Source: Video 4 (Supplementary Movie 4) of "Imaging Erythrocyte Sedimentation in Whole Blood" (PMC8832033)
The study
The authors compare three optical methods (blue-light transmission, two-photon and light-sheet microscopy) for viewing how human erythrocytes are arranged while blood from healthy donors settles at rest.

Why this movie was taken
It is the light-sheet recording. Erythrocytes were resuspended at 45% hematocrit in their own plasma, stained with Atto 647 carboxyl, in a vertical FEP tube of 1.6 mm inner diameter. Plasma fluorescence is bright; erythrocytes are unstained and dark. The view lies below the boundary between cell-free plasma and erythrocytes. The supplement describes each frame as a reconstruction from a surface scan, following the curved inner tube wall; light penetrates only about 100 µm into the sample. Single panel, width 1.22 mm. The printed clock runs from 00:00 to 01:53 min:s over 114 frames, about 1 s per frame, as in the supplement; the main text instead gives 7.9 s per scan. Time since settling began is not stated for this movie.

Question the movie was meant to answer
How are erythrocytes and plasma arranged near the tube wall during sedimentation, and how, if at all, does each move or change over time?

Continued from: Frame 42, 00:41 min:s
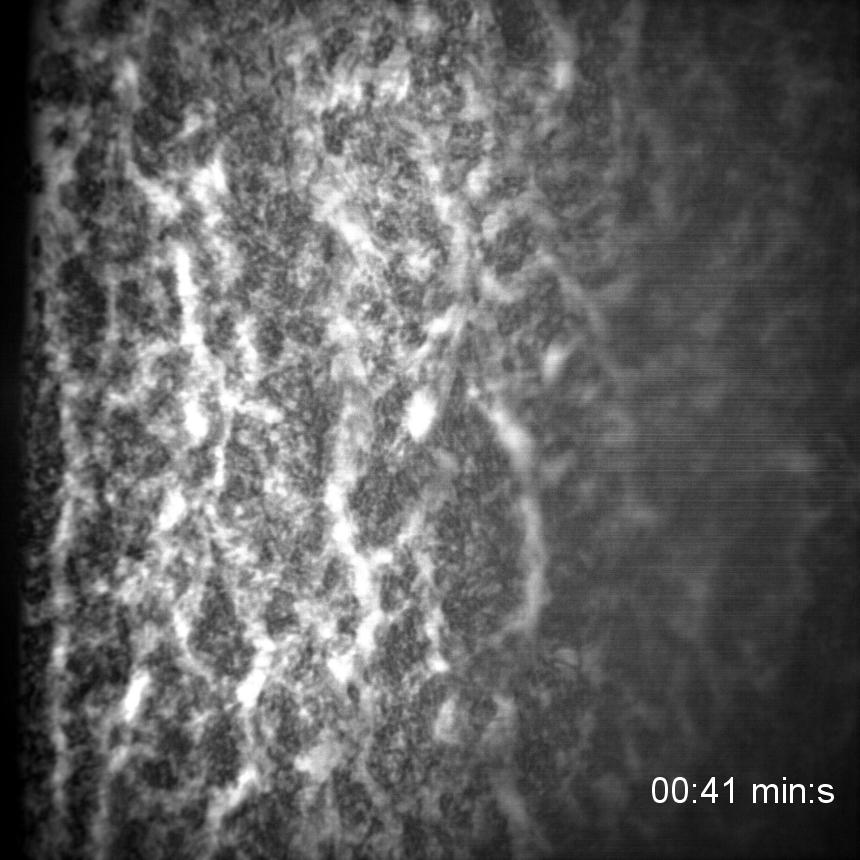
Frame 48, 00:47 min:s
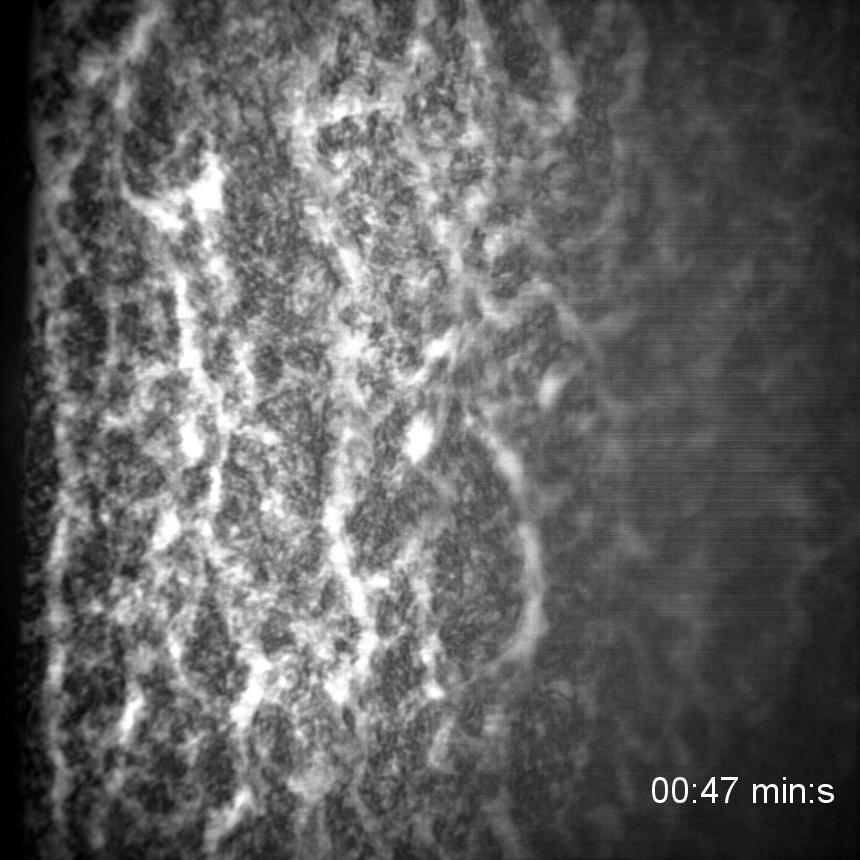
The erythrocyte network keeps sinking as one connected mass, but it slows most near the brighter lateral edge. In six seconds the oval's border descends about 38 µm, the compact plasma pocket about 34 µm, and the teardrop and aggregates near that edge about 28–30 µm, or roughly 5–6.5 µm/s. Cells on the opposite, dimmer side still sink about 57 µm, or 9.5 µm/s. Compaction, which makes it harder for plasma to escape, probably contributes to the slowing, but so uneven a change also suggests stronger drag or tighter packing on one side.

The channel between teardrop and oval stays open and changes little, though its side spur fails to restore the Y as the branch beneath the small aggregate dims. Under the oval's lower end, a thin plasma seam leading toward the bright pocket by its medial flank becomes somewhat clearer. Higher up, separate patches join into a V beneath one aggregate and an arch forms over another, suggesting aggregates separating along their borders, unless material moved in depth.

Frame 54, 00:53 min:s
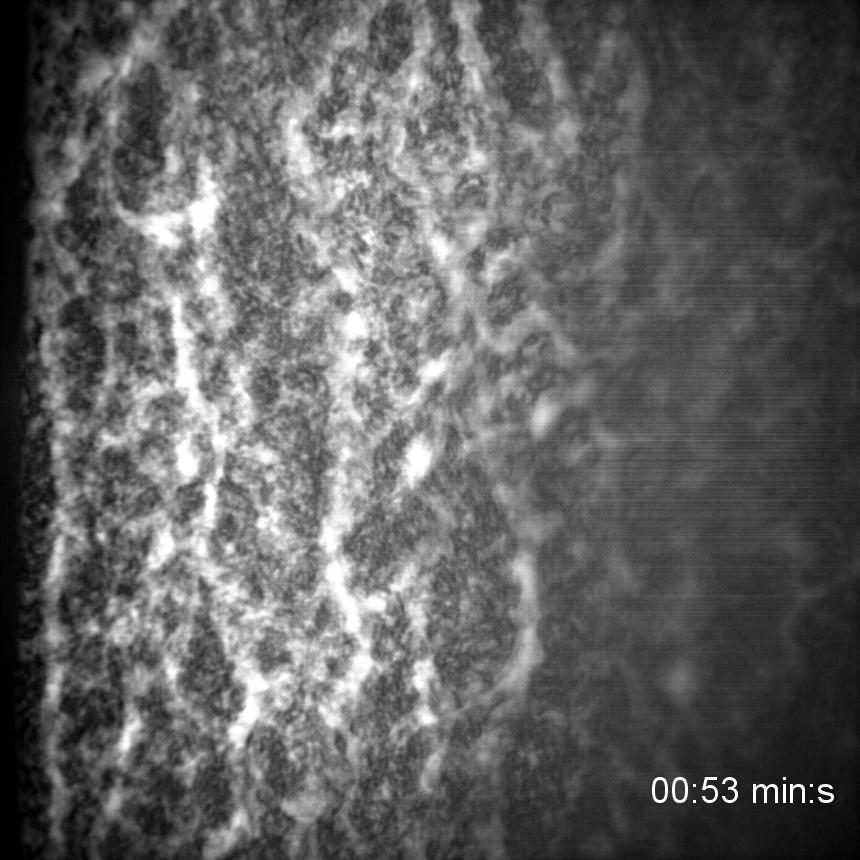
The erythrocyte network now settles without much internal reshuffling, although its sides sink at very different rates. In six seconds the teardrop and aggregates near the brighter lateral edge descend about 27 µm, the oval about 40 µm and cells on the opposite, dimmer side about 56 µm, roughly 4.5, 7 and 9.5 µm/s. The mass is therefore being sheared smoothly rather than moving as a block: neighbours keep their order while the far side gains on the near one. The teardrop and the compact plasma pocket keep their outlines, and the channel between teardrop and oval stays continuous, its longest-lived opening so far. A denser, more tightly linked network would probably yield less readily.

Rearrangement concentrates above and lateral to the oval aggregate. The plasma seam along its upper lateral border progressively fades and loses continuity, while its lower part stays bright and still curves beneath the oval. A faint crosswise seam appears above it, and small dark cell clusters emerge amid plasma nearby. Cells are probably crowding into the old border as packing loosens above, unless material moved in depth. Higher up, the recently formed plasma arch also breaks, whereas the V persists. Upward flow remains undetectable.

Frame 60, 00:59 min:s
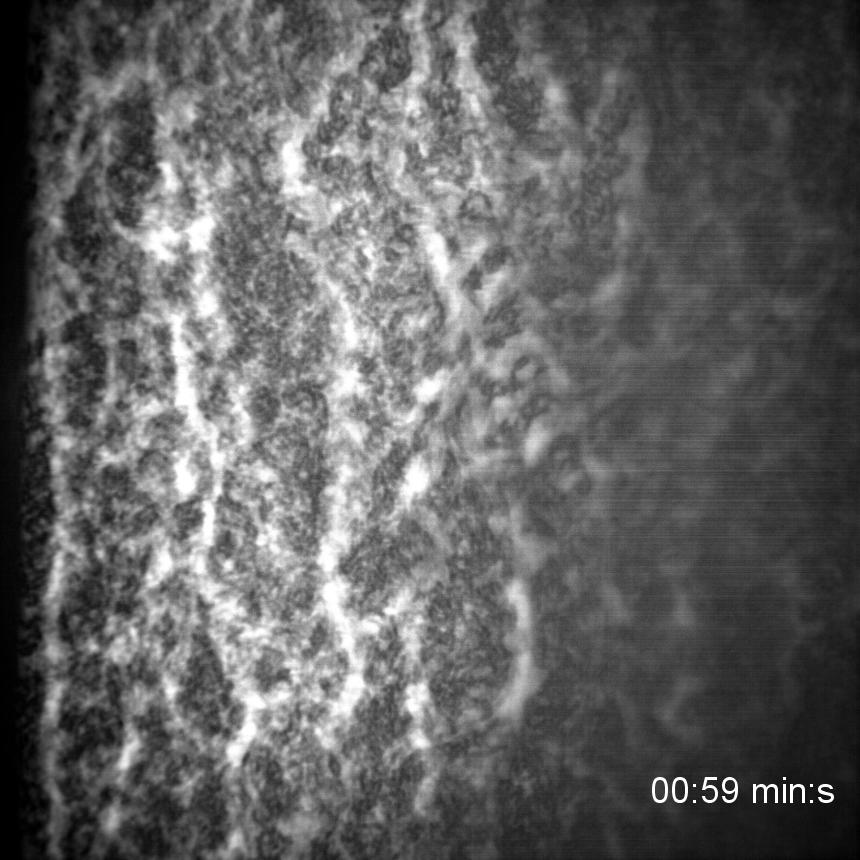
The erythrocyte network keeps its local order while sinking, and the plasma channel between teardrop and oval keeps its outline throughout, extending its longest open spell. In six seconds the teardrop and aggregates near the brighter lateral edge descend about 25 µm and the oval about 35–38 µm, or roughly 4–6 µm/s, slightly slower than before. Cells on the opposite, dimmer side hold near 9 µm/s, now about twice the edge rate, so the mass shears steadily instead of moving as a block. Continued compaction could both slow the mass and stiffen it against rearrangement.

Reshuffling persists mainly above the oval. Separate plasma pockets there merge into a brighter, lengthwise streak roughly 80–100 µm long, while patches in the neighbouring seam dim. Small dark cell clusters, probably rouleaux fragments, stand out more clearly in plasma below the streak, which supports locally loosened packing. The thin seam beneath the oval fades, so cells are probably closing that gap, unless material moved in depth. Upward flow remains unseen.

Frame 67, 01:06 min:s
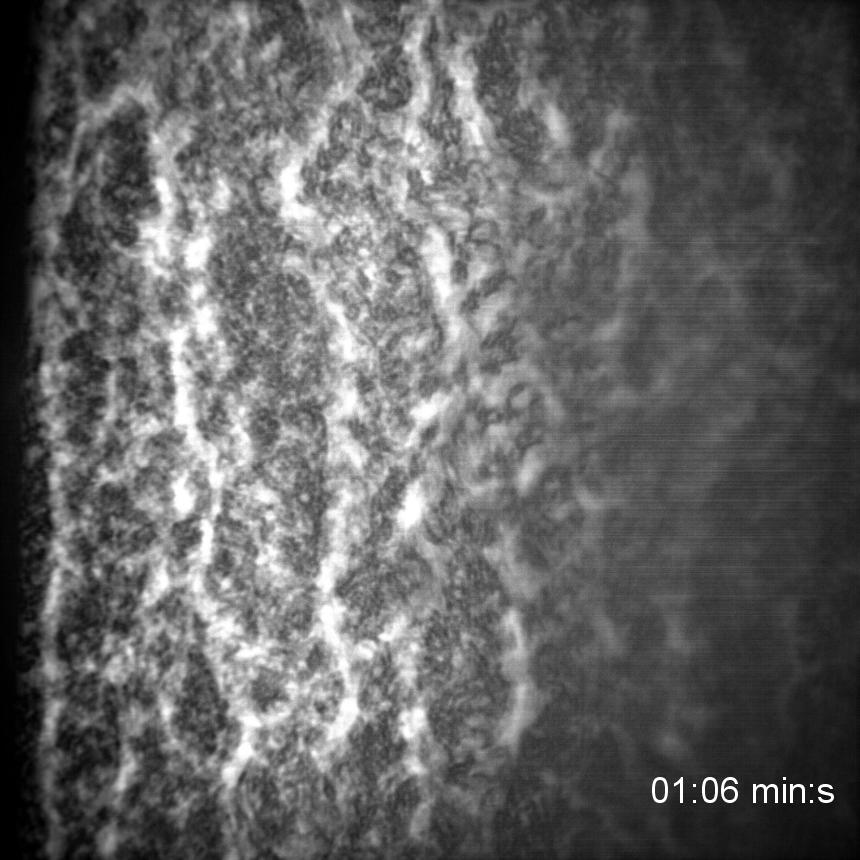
The erythrocyte network keeps sinking with little internal mixing while plasma shifts mostly along the edges of aggregates. In seven seconds the teardrop and aggregates near the brighter lateral edge descend about 26–28 µm, the oval and compact pocket about 38–42 µm and cells on the opposite, dimmer side about 64 µm. The edge slows further, to about 4 µm/s, while the dimmer side stays near 9 µm/s, so shear is still growing. On that side cells sink faster above than below, consistent with the column shortening as it compacts.

The channel between teardrop and oval remains continuous though its lower limb begins to thin, and the seam along the oval's lower lateral border dims, thins and becomes patchy, probably as cells crowd into it. Above the oval, the lengthwise plasma streak lengthens by about 25 µm: its upper end stays nearly level while the surrounding cells sink, so it extends upward relative to them. Rising plasma could do this, but so could cells parting or moving in depth.

Nearer the lateral edge, the broken plasma arch gradually reforms over its aggregate, while the V beneath loses part of one arm. Aggregate borders thus seem to be the network's recurrent weak points.

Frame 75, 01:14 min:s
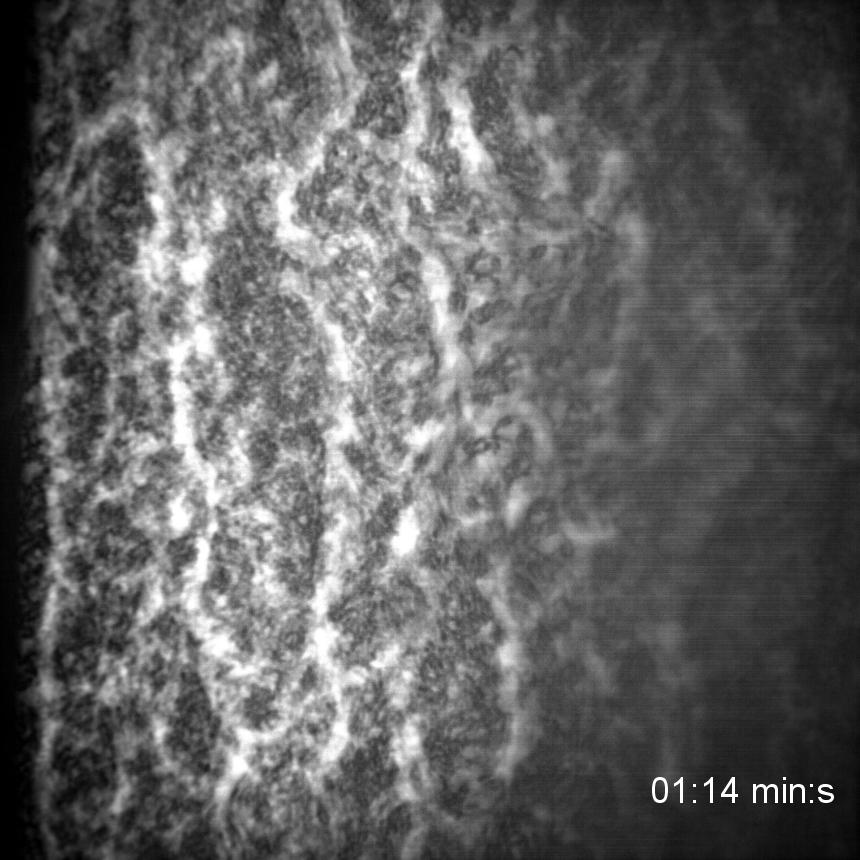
The erythrocyte network is settling more and more unevenly, and the plasma channel between teardrop and oval is tightening in its lower part. In eight seconds aggregates near the brighter lateral edge descend about 26 µm, the compact pocket about 40 µm and cells on the opposite, dimmer side about 75 µm. The edge slows to about 3.3 µm/s while the middle holds near 5 and the dimmer side near 9.5 µm/s, almost three times the edge. Compaction alone would not obviously slow one side only; drag or adhesion at the wall there is a possible cause.

The channel's lower limb thins and dims further but stays continuous, probably as cells crowd into it. Along the oval's lower lateral border the lowest stretch of plasma goes on fading, but a compact bright spot forms above it and links with the patch higher up, so this seam is rearranged more than lost.

The lengthwise streak above the oval now sinks with its surroundings and keeps its length. This does not sustain the upward extension seen last time, so that gave little evidence of rising plasma. A faint crosswise seam and small dark clusters beside the streak become clearer, consistent with loosened packing there. The plasma arch and the V persist.

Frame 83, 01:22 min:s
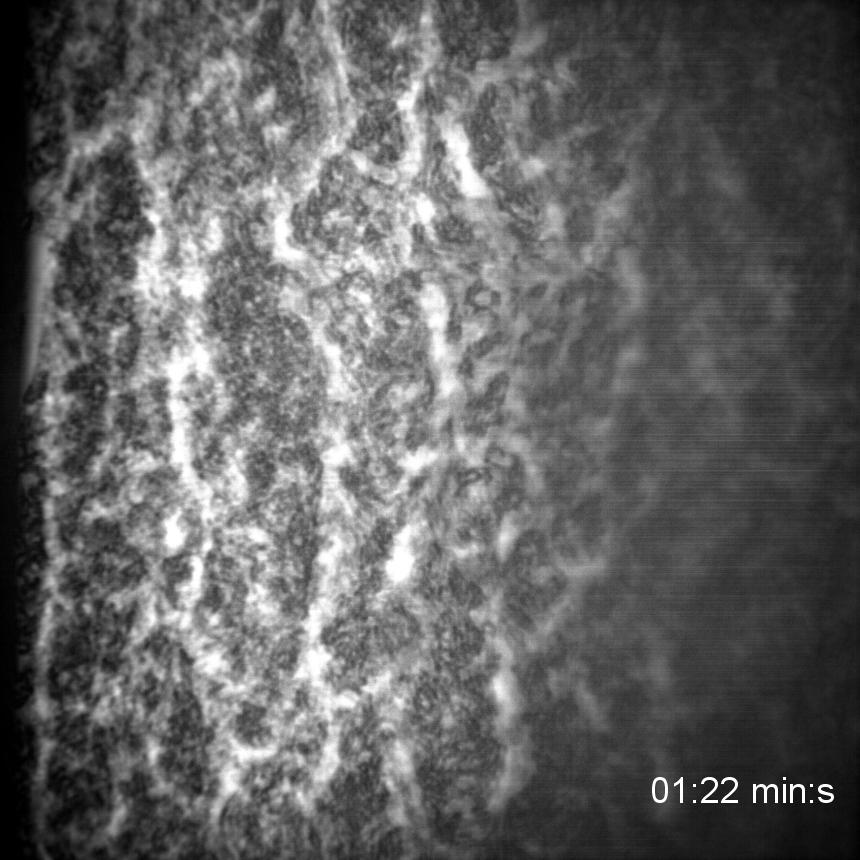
The erythrocyte network keeps sinking with a strong side-to-side shear while plasma paths around its aggregates close and open. In eight seconds aggregates near the brighter lateral edge descend about 24 µm, the compact pocket about 40 µm and cells on the opposite, dimmer side nearly 80 µm, roughly 3, 5 and 9.5 µm/s. These rates barely differ from the last interval, so the slowing has levelled off.

The channel between teardrop and oval is still traceable, although its lower limb dims and thins further. The long seam closer to the lateral edge also narrows midway and nearly breaks into separate stretches. Cells are probably crowding into both gaps.

Higher up, within the first few seconds, a thin plasma seam sharpens beneath a small aggregate, joining the seams on either side into a U that lasts through the interval. The lengthwise path below it is left as a small isolated pocket, and the faint crosswise seam near the streak fades. This again suggests local exchange along aggregate borders, although movement in depth could mimic it. Upward flow remains unseen.

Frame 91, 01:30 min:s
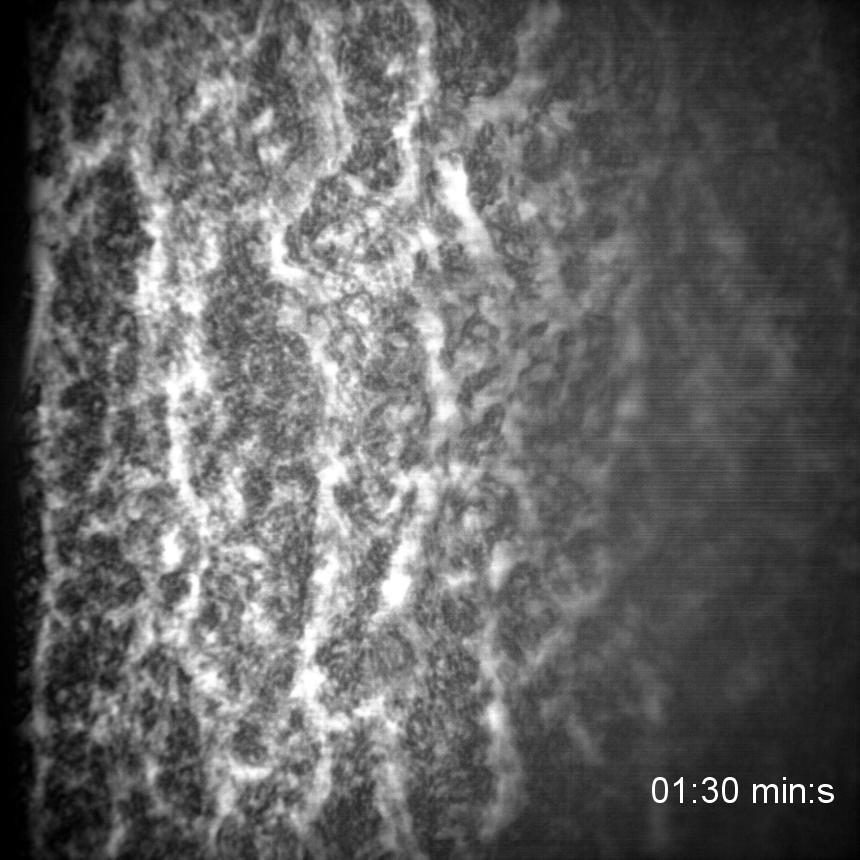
The erythrocyte network keeps settling as a sheared, connected mass while one plasma path links up and another closes. In eight seconds features near the brighter lateral edge descend about 23 µm, those around the channel junction and compact pocket about 28–35 µm and cells on the opposite, dimmer side about 75 µm. The dimmer side thus sinks about three times as fast as the edge, as before.

The compact pocket stretches upward relative to the sinking cells and joins the plasma patch above it, forming an oblique seam nearly 200 µm long. Cells between them have probably parted along an aggregate border; rising plasma or material moving in depth could look the same.

The U beneath the small aggregate proves short-lived: after about ten seconds its base thins and breaks, and that aggregate again abuts the one below. Plasma specks grow within the lower aggregate, suggesting locally looser packing. The bright oblique streak beside the U extends at its lower end, so paths do not lengthen in a single direction, and upward flow remains unproven.

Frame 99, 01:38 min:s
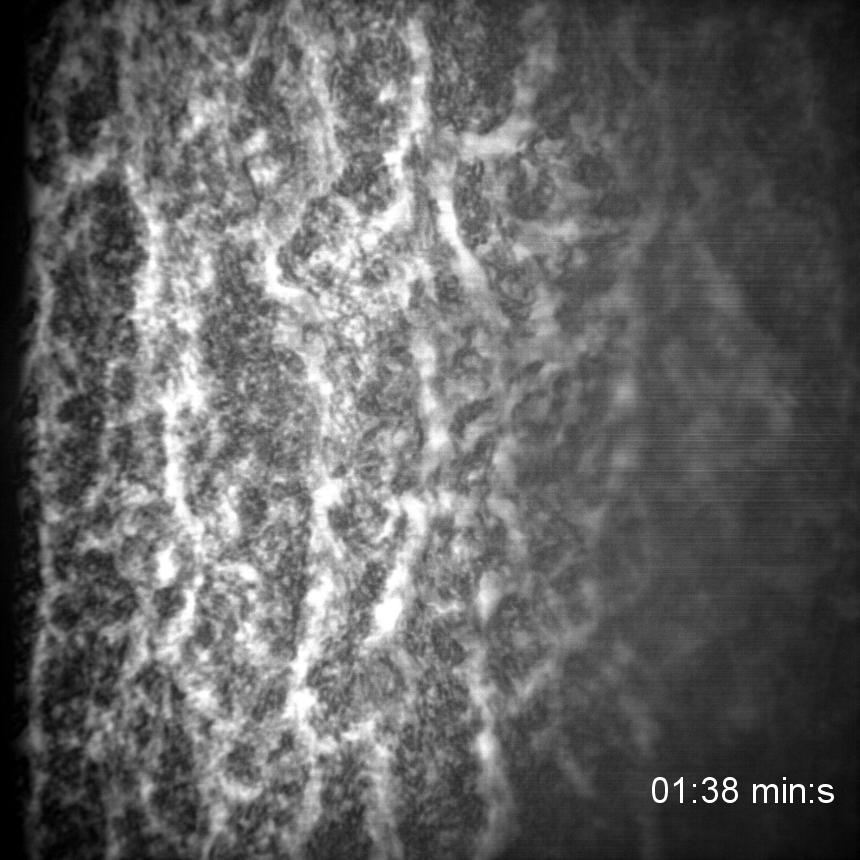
The erythrocyte network keeps settling at an unchanged, strongly sheared pace, but one of its loosened spots is yielding further. In eight seconds features near the brighter lateral edge descend about 24 µm, those near the channel junction and the oblique seam about 30–40 µm and cells on the opposite, dimmer side about 70 µm, roughly 3 to 9 µm/s across the mass.

Below the small aggregate whose U-shaped border had closed, plasma gathers again: over several seconds the medial arm extends obliquely into the speckled aggregate beneath. That aggregate keeps a dark, compact side, while the rest becomes a mesh of small dark clusters in plasma. Its cells are probably losing contacts or being pulled apart, as the shear across this part of the network could do, unless material moved in depth.

The neighbouring oblique streak narrows while lengthening downward, and a crosswise plasma seam brightens near its upper end. The lengthwise seam below becomes thinner and more beaded, so gaps are still being squeezed as others open. Upward flow remains unseen.

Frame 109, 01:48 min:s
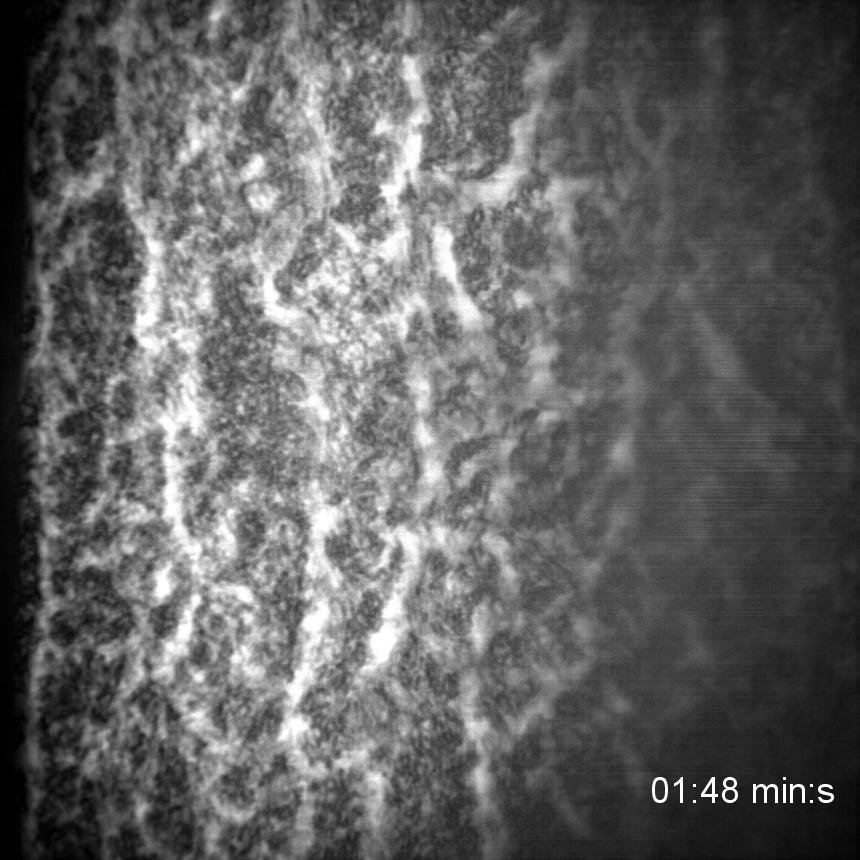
The erythrocyte network keeps settling as a sheared mass, and the plasma gaps around its loosened aggregate change shape instead of simply growing. In ten seconds features near the brighter lateral edge descend about 23–30 µm, those near the channel junction and oblique seam about 37–50 µm and cells on the opposite, dimmer side about 90 µm, so the far side still sinks about three times as fast as the edge and no further slowing is evident.

The plasma arm that had pushed into the speckled aggregate shortens, while a second patch brightens beneath the small aggregate above, partly retracing its lost border. The mesh of dark clusters remains, so its cells have not visibly repacked.

The neighbouring streak stops lengthening: its tail fades and its upper end sinks, leaving a shorter, compact pocket. The crosswise seam above it broadens and links upward into a curved border around another aggregate. Cells probably squeeze one gap as neighbours part elsewhere, although movement in depth could contribute. Upward flow remains unseen.

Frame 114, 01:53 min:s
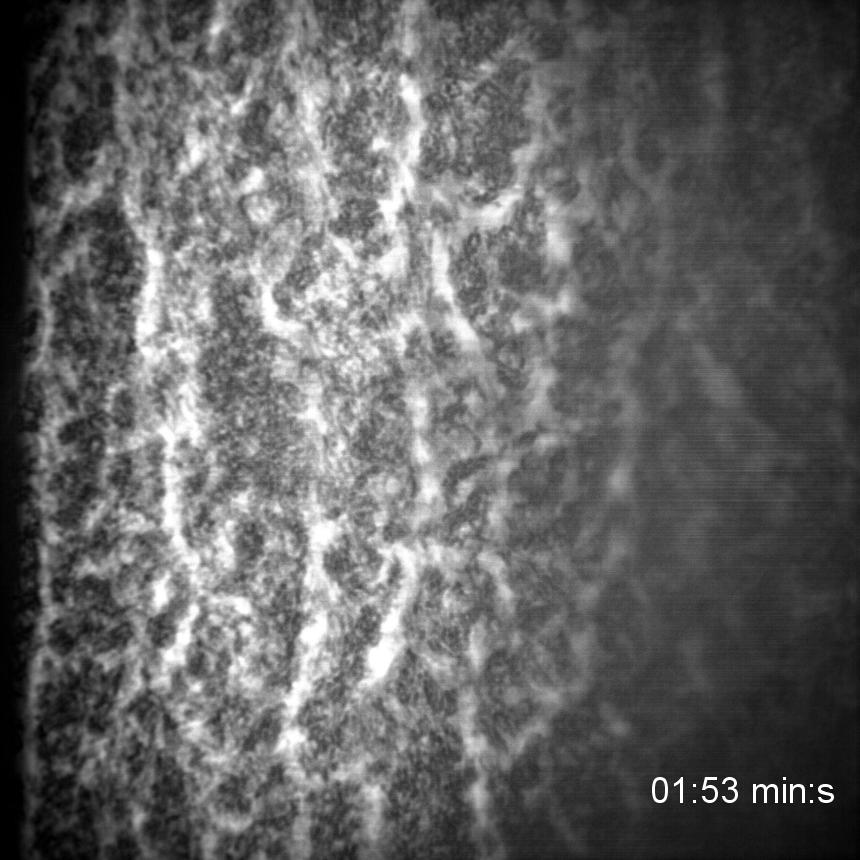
The erythrocyte network is still settling as a sheared mass when the recording ends, with plasma again changing places along an aggregate's edge. In five seconds features near the brighter lateral edge descend about 11–16 µm, the upper plasma seams and the streak's tail about 20–27 µm and cells on the opposite, dimmer side about 42 µm, or roughly 3, 5 and 8 µm/s.

The curved plasma border that had linked upward around an aggregate now thins, and its upward arm dims and becomes patchy. Just below, on the deeper-shaded flank of the neighbouring aggregate, a plasma pocket brightens over the last two to three seconds and a short crosswise seam sharpens beneath it. Cells probably press into one border as the next one parts, though movement in depth could look the same. The speckled aggregate keeps its loose mesh.

Over the whole movie, erythrocytes sink as a connected mass that slows about threefold at the brighter lateral edge but only by about a third on the dimmer side, and its plasma gaps travel with it and repeatedly reshape. Upward drainage is required by displacement but was never seen directly.

